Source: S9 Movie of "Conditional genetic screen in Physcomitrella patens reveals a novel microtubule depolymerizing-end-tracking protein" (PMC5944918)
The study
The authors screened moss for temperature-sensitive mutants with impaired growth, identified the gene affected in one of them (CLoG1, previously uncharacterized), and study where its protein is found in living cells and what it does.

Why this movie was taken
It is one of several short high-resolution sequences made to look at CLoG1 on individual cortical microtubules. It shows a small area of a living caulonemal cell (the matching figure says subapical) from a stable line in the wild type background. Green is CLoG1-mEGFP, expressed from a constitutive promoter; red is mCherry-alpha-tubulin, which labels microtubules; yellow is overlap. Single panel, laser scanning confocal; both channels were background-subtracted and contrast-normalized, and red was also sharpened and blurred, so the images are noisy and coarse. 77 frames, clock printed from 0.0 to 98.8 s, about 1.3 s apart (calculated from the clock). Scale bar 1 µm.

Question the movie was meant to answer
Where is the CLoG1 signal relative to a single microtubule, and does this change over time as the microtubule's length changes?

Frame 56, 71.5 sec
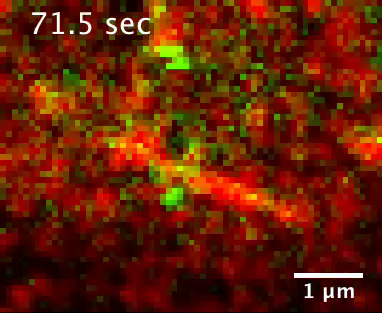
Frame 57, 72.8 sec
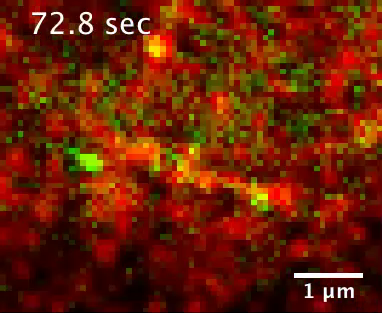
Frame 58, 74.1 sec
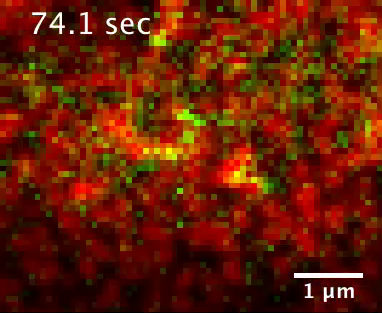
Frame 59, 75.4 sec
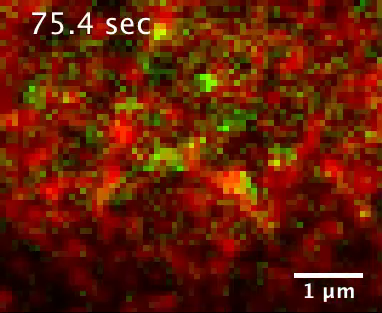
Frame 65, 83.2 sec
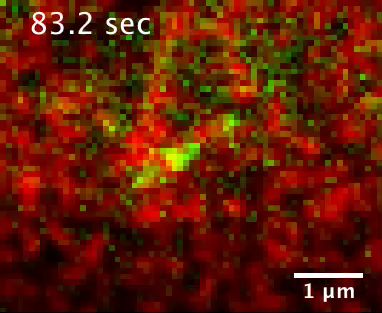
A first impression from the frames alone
Retreat appears to slow by about half once CLoG1 sits at the end. Seen: the tubulin limit steps back about 1.1 µm from 70.2 to 74.1 s (near 17 µm per minute) with no lasting CLoG1 cap. It then nearly halts for one frame as CLoG1 lines its edge, and continues at about 7-8 µm per minute with the focus. Known: mean shrinkage in Arabidopsis is about 16 µm per minute (PMC8293678), so the capped phase is the slower one. Inference: CLoG1 at the end could brake depolymerization without rescuing it. Sideways shift of the distal stretch, focus loss, or one bundle member ending earlier could inflate the first rate. No moss baseline is measured here.

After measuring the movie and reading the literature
One microtubule's shrinkage slowed near CLoG1's arrival
In one moss microtubule the newest micrometre seemed to be lost faster than the rest, with the slowdown falling near the moment a CLoG1 spot joined the shrinking end, but the only comparable movie does not confirm it and nothing here shows that CLoG1 is the cause.

First, what is missing. The causal claim needs many catastrophes aligned to CLoG1 arrival, measured in tubulin alone, and ends without CLoG1. Neither exists here. The one repeat test that could be run, in S8, came out against the claim.

In this movie the tubulin limit holds near 4.9-5.0 µm until 70.2 s and then withdraws. A CLoG1 focus follows the end back, almost in a straight line from 72.8 to 92.3 s, at 7.5 ± 0.3 µm/min. Before that, by eye, about 1.1 µm goes in three frame intervals, near 17 µm/min. Single-frame edges scatter by 0.1-0.2 µm, and tubulin alone is compatible with one rate of 11. Adding the later CLoG1 track favours two rates, early medians 14-24 (bound near 12) and late 8-9, robust to strip width, sideways swing and focus offset. Constant-speed simulations with real background noise reach that preference in at most 5% of runs, though they do not model swing and the event was picked after it was seen. A slowdown is therefore likely in this one event; 'by half' is not fixed, and the one-frame near halt is within error.

S8, the only other catastrophe movie, has a best fit of the same sign, about 12 then 4.5-6 µm/min, near where the end meets a focus. But 38-58% of constant-speed simulations do as well, and nearly all simulated 12-to-5.5 events do better. The repeat count is 0 of 1. S4-S7 show foci at the shrinking end from the start or close to it and cannot test it.

Does CLoG1 brake? A brighter focus is not slower in S9 and goes with faster shrinkage in S8, partly from dim last frames. The capped speed is the paper's ordinary fast-end speed, 7.9 ± 2.9 µm/min. CLoG1 RNAi slows overall turnover, and the authors suggest CLoG1 promotes depolymerization. The Arabidopsis value of 16.48 ± 6.25 is real but from another species and marker. Ordinary variation along the filament, with CLoG1 as passenger, is the better reading; measurement error from switching tracers is the main rival.

The paper shows the trace in Fig 8B without measuring it. Figure labels there match frame numbers, not the clock, so absolute rates carry a timing doubt; the ratio does not. No report of a speed change at CLoG1 arrival was found.

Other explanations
1. Measurement effect (about 30%): early speed comes from tubulin, late speed from CLoG1, with sideways swing or defocus of the distal stretch. For: the filament shifts sideways and broadens in frames 58-62, three intervals only, tubulin alone allows one rate, S8 control fails. Against: tracer-switch simulation rarely reproduces S9, offset and swing fits keep it, whole-field channel means are steady.
2. CLoG1 brakes the end (about 10%). For: coincidence in S9; S8 best fit has the same sign and place. Against: S8 not above noise, no dose relation in S9, and in S8 brighter foci go with faster shrinkage (r = 0.81, partly driven by dim last frames); CLoG1-RNAi cells have slower, not faster, microtubule turnover, though that bulk measure does not isolate shrinkage speed.
3. Two overlapping filaments ending separately (about 5%). For: proximal S9 tubulin looks weaker after frame 58. Against: that measure is noisy (about 40 to 20 units, frame SD 13-19), with no clear brightness step beforehand.

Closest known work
Nearest, opened: PMC5944918, same movie; reports end tracking and pooled speeds. Left as new: only a possible speed change around CLoG1 arrival in one event. PMC8293678 (opened): Arabidopsis hypocotyl shrinkage 16.48 ± 6.25 µm/min; other species, cell and marker, so not a baseline for an uncapped moss end. PMC3578873 (opened in part): MAP65 bundles in vitro, abstract reports limited bundle depolymerization; single-filament plus-end shrinkage in its Table 2 is 14.25 and 40.49 µm/min in two tubulin conditions; different protein. PMC6927755 and PMC5288973 (abstracts only): Ska-Ndc80 microtubule tracking; plant proteins tracking growing ends.

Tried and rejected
My first draft counted S8 as a repeat; its own constant-speed control came out against that, so it was withdrawn. First per-frame end fit with free angle and offset jumped between frames and was dropped. Tubulin-only S9 fit not decisive. Brightness-speed test gave no support for a brake. Whole-field focus loss: channel means steady. Focus tracking in frames 58-59 picked an off-axis spot, so joint fits use focus frames 60 onward. Searches for a moss shrinkage baseline without CLoG1-mEGFP found none. Tests that the causal claim needs but cannot be run here: many catastrophes aligned to CLoG1 arrival measured in tubulin alone; ends without CLoG1; wild type versus mutant and dose series.

